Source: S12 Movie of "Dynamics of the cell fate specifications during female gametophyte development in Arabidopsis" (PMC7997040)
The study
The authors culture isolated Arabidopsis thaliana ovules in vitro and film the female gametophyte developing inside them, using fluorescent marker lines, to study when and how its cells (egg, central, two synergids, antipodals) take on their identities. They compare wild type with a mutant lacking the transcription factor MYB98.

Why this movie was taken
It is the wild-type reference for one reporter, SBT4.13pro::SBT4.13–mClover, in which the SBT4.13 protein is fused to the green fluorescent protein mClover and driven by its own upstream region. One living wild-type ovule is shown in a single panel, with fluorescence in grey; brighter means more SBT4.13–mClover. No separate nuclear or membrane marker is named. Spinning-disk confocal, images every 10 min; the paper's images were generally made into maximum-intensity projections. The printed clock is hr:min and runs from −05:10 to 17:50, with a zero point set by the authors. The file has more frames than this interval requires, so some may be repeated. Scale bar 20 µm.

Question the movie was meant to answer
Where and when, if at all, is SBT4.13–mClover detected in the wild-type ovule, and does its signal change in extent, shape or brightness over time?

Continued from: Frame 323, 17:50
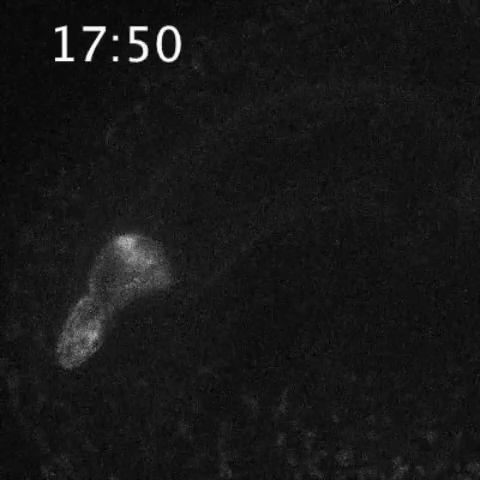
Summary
The ovule's integuments enclose a haploid female gametophyte, whose sister nuclei become partitioned into cells with different fates. SBT4.13–mClover reports when one cell's programme produces a subtilisin-like protease. The gametophyte shows none from −05:10 to −00:30. At 00:00 a single patch appears at the probable micropylar end and strengthens through 02:20 and 03:20; the authors label this cell "EC", the egg cell, from 03:40.

The egg cell then reshapes. Its inner end bulges from about 03:40, forms a dome by 04:40 and swells sideways by 05:30, probably into the central cell's space. The fusion lies in two bright regions by 07:20 and its total levels off at about 09:00–10:20. From about 10:20 a dim compartment, probably a vacuole, persists on the micropylar side of a chalazal cap, while labelled cytoplasm rearranges within ten minutes, especially in the micropylar half. Signal falls from about 10:20, then holds from about 16:10 at roughly a third of its maximum, though the cell keeps its cap, neck and body. Bleaching, reduced synthesis, turnover and secretion could all contribute. Meanwhile the gametophyte probably enlarges: its flanking integument lines separate from about 19 to 23 µm.

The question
SBT4.13–mClover is strongly detected only in the egg cell, first at 00:00. For this ovule the movie answers where and when clearly, provided the authors' "EC" label is accepted; without nuclear or membrane markers, I cannot confirm identity independently. One qualification is a very faint patch at the chalazal end, present from about 05:00 (see 3). Extent and shape clearly change, from a compact patch (03:20) to a domed, two-part cell (07:20, 11:10) that lasts to 17:50. Brightness clearly rises, falls and then levels off. Partial saturation between about 06:30 and 10:30 blurs the peak's height and exact time, but not the decline. Onset means detectable protein, so transcription began earlier.

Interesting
1. The egg cell elongates from about 18 µm at 03:20 to 26 µm by 09:40, then gains only about 1 µm more by 13:40, with the inner end supplying roughly two-thirds. The gametophyte widens from about 05:00 to 13:00, so egg and central cell may enlarge together, perhaps by vacuole expansion. I am fairly sure of the shape change, less of its cause, since rotation contributes in projections. Three-dimensional imaging with egg-cell membrane and tonoplast markers would test it.

2. A dim compartment persists under the cap from about 10:20 while the micropylar cytoplasm keeps rearranging, so polarity may be stable despite streaming. It lies between cap and micropylar half, which suits the vacuole of a polarized egg cell. In the authors' wild-type ovule with mitochondrial and nuclear egg-cell markers, the nucleus sits in a similar cap, with unlabelled space on its micropylar side; the zygote also has an apical nucleus and basal vacuole (PMC10739889). Confidence is moderate; nuclear and tonoplast markers, plus actin disruption, would test this.

3. The chalazal patch reaches a few per cent of the egg cell's brightness by 06:30 and about a tenth around 15:00, moving deeper toward the chalaza. It lies where the authors label antipodals expressing this reporter in a myb98 ovule. Wild-type antipodals may make a trace of the protease, or they or nearby tissue may autofluoresce. Confidence that the patch exists is high, that it is fusion low; an unlabelled ovule and an antipodal marker would decide.

4. Egg-cell signal falls after about 10:20 without label building up around the cell: the surrounding glow falls with it. Expression may be a pulse that settles to a lower rate, or secreted mClover may be quenched in acidic apoplast. The late plateau argues against bleaching alone, but confidence is low. Varying the imaging interval, a pH-tolerant tag and a promoter-only nuclear reporter would separate these.

